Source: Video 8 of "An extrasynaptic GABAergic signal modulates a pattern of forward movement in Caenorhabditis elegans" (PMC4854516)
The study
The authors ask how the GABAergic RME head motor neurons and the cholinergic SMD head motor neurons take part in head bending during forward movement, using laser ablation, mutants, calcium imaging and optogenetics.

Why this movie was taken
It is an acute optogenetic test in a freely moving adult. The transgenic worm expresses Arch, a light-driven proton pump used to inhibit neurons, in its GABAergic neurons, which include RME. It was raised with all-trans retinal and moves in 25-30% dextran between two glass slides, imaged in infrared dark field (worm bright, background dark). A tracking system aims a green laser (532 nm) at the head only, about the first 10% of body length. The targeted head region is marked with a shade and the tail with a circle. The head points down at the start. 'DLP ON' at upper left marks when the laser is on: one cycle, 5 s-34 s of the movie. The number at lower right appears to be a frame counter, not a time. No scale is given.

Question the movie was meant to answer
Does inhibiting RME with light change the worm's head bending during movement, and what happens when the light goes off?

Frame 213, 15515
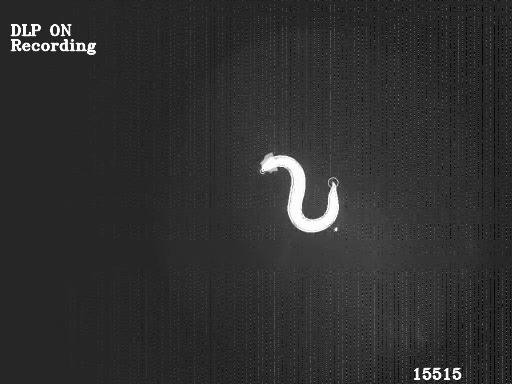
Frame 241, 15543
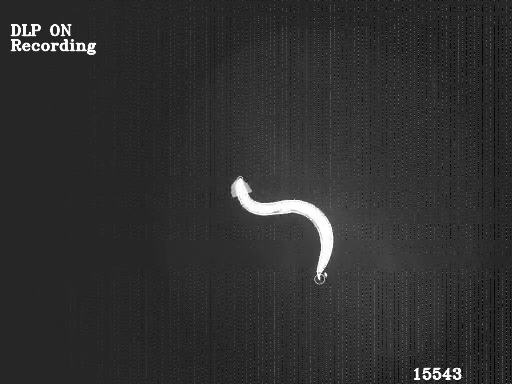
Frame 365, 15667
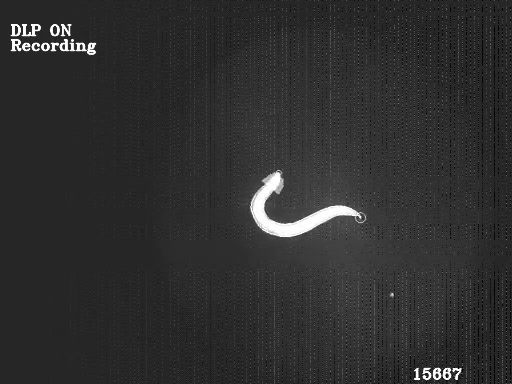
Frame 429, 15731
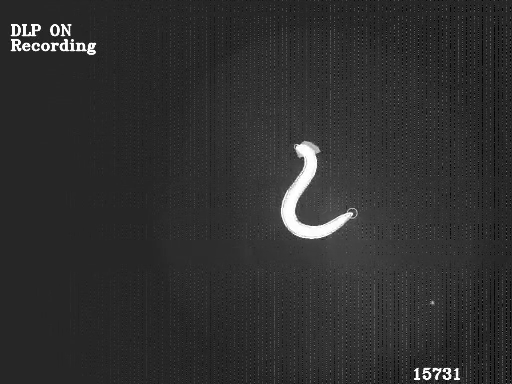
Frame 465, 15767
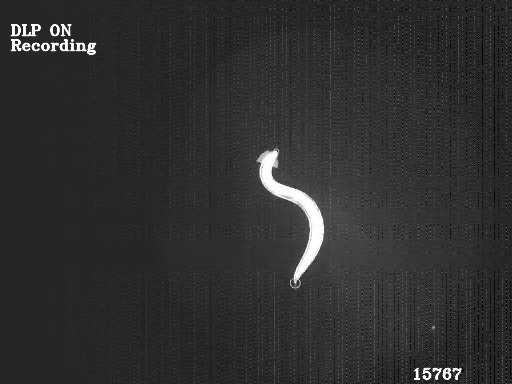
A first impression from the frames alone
The head oscillator slows progressively while GABAergic head neurons are illuminated, then recovers. Seen: full head-bend cycles take about 47 counts before light, about 64 mid-illumination and about 80 late. The cycle spanning light-off takes about 106, and by 16519-16759 cycles are back to about 46-59. The question concerns bend amplitude, so the timing effect is separate. Established: RME is described mainly as limiting bend amplitude, with SMD driving bending. Inference: RME output, or another lit GABAergic head neuron, may also help terminate each contraction. Alternatively, bigger bends simply take longer in viscous dextran. The drift across the light period suggests something accumulating, such as proton-pump load or adaptation, rather than an instantaneous gain change.

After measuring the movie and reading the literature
One worm's head swings slowed during light silencing
In one worm, while light was used to silence inhibitory nerve cells in the head, each head swing became larger and, over about half a minute, nearly twice as long, then recovered; whether the light caused the slowing beyond making the swings larger is untested.

What cannot be settled comes first: this is one worm and one light period, no no-retinal worm or second Arch trial is available, and no dark cycles match the largest lit bends well. The slowing is seen; that light caused it is inferred.

The first reader's cycle times were right. A full neck cycle took about 46 frames (1.5 s) before the light. In light it began at 47, wandered between 53 and 76, and the last three clean cycles took 78, 79 and 85. The cycle spanning light-off took 105, then 73, 62, 57 and 54. Other segments and a phase method agree.

Bends also grew: at light-on, and again by about a fifth late in the light. In the neck at 15-30% of body length, bend size divided by duration stayed near the dark value (0.24 pre, 0.22-0.24 lit), as if bends went further at an ordinary rate. But this does not hold in front of or behind that region. A late switch between bends and simply larger bends predict the same thing.

The least ordinary part is the lag. After light-off, 2 of 2 neck cycles were longer than every dark cycle of similar size (7 of 7, 8 of 8); at 30-45% the second was longer than only 5 of 8, and the ratio test is not significant at 8-20%.

Several results count against a light-specific slowing. The late-lit cycles are not slower than their few dark matches. The same worm made a 94-frame cycle in darkness in a deep bend. The drift reverses midway, and 4 of 51 shifts of the series give as steep a slope. Video 9 also slows in darkness when bends are deep. On the other side, in Video 9 activating the neurons cut head bending by 32% and 23% with little change in mid-body period.

The source paper's figures for this experiment report amplitude, a speed loss of about 22% and an efficiency loss of about 14%, and, in unlit worms, slower waves with deeper bends. Those means imply only about 9% slower waves, so this movie may be extreme. The nearest paper I opened, Deng 2021, already shows lower undulation frequency under light in the integrated form of this array, with no-retinal controls. The original strain was described as loopy and sometimes slow, and a pan-neuronal Arch strain recovers late.

What is left as new is narrow: a build-up during one head-only light period and a two-cycle lag after it. The authors' own 25 Arch trials could test both.

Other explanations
1) Mechanics alone: large bends take longer in dextran or at a capped muscle rate, about 28%. For: the neck ratio at 15-30%; the unlit deep bend at 1711 took 94 frames, as long as the late lit ones; Video 9 mid-body period correlates with amplitude over the whole movie (rho 0.79); the paper's wave speed falls at high angle of attack. Against: 2 of 2 after-light cycles are slow for their size; in Video 9 head curvature SD fell 32% and 23% in light with little change in mid-body period (smaller amplitudes, other strain).
2) Spontaneous change of state in one worm, about 22%. For: slow dark cycles in both movies, reversing excursion, shift rank 4 of 51. Against: 3 of 3 last clean lit cycles are 78 or more, then recovery after light-off.
3) Heat or light response without Arch, about 7%. Not testable here. Against: no-retinal worms of the same array unaffected by 565 nm whole-body light; wavelength and intensity differ.
4) Recording artefact, about 3%. Against: counter has no gaps in the given frame/clock pairs, no duplicated frames (minimum difference 1.5 grey levels), same result with two methods and several segments. True camera rate is not independently known.

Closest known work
Nearest: PMC7986531 (Deng 2021, opened): integrated form of the same ncEx2351 unc-47p::Arch array; light lowers undulation frequency and speed, with recovery and no-retinal controls. Same: array and direction. Differs: whole-body light including D neurons, agar or buffer. Left as new: only the build-up within one head-only light period and the two-cycle lag afterwards, in one worm. PMC3357435 (Okazaki 2012, opened): ncEx2351, as in the source strain list; loopy forward movement, some animals slowing in green light; a pan-neuronal Arch strain recovers late after 30 s (83%, n = 60), pH suggested. Differs: no period measured, no head-only beam. PMC8560089 (Ji 2021, opened): relaxation oscillator with switching thresholds; a raised threshold giving bigger, longer bends is my inference; RME not tested in passages read. PMC5780042 (Fouad 2018, opened): a possible cap on rate of curvature change trades amplitude against frequency. PMC4999416 (search abstract only): Arch silences synapses through raised pH. PMC3397962 (opened): Arch as a silencer, nothing on this.

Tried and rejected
Instant period step at light-on: rejected after the coil, the first clean lit cycle is 47 frames. Loss of bending rate in light: no significant decline in maximum curvature rate (rho -0.28, p 0.38), though the 30-45% ratio does fall. Longer holding at peak: dwell near 0.5 in most cycles, with excursions to 0.73 and 0.63 near frames 481-532. A constant bend rate along the whole anterior body: rejected, true only at 15-30%. Amplitude plus lit fraction plus accumulated light fits better than amplitude alone (R2 0.84 against 0.71, AIC -127.8 against -116.0), but amplitude plus accumulation without the lit term does not (AIC -114.5); I chose the term and cycles are correlated, so little weight. Long mid-body values near 1400-1500 are a missed crossing. Video 9 head-segment periods are unreliable in light because low-amplitude crossings are missed, so mid-body was used.

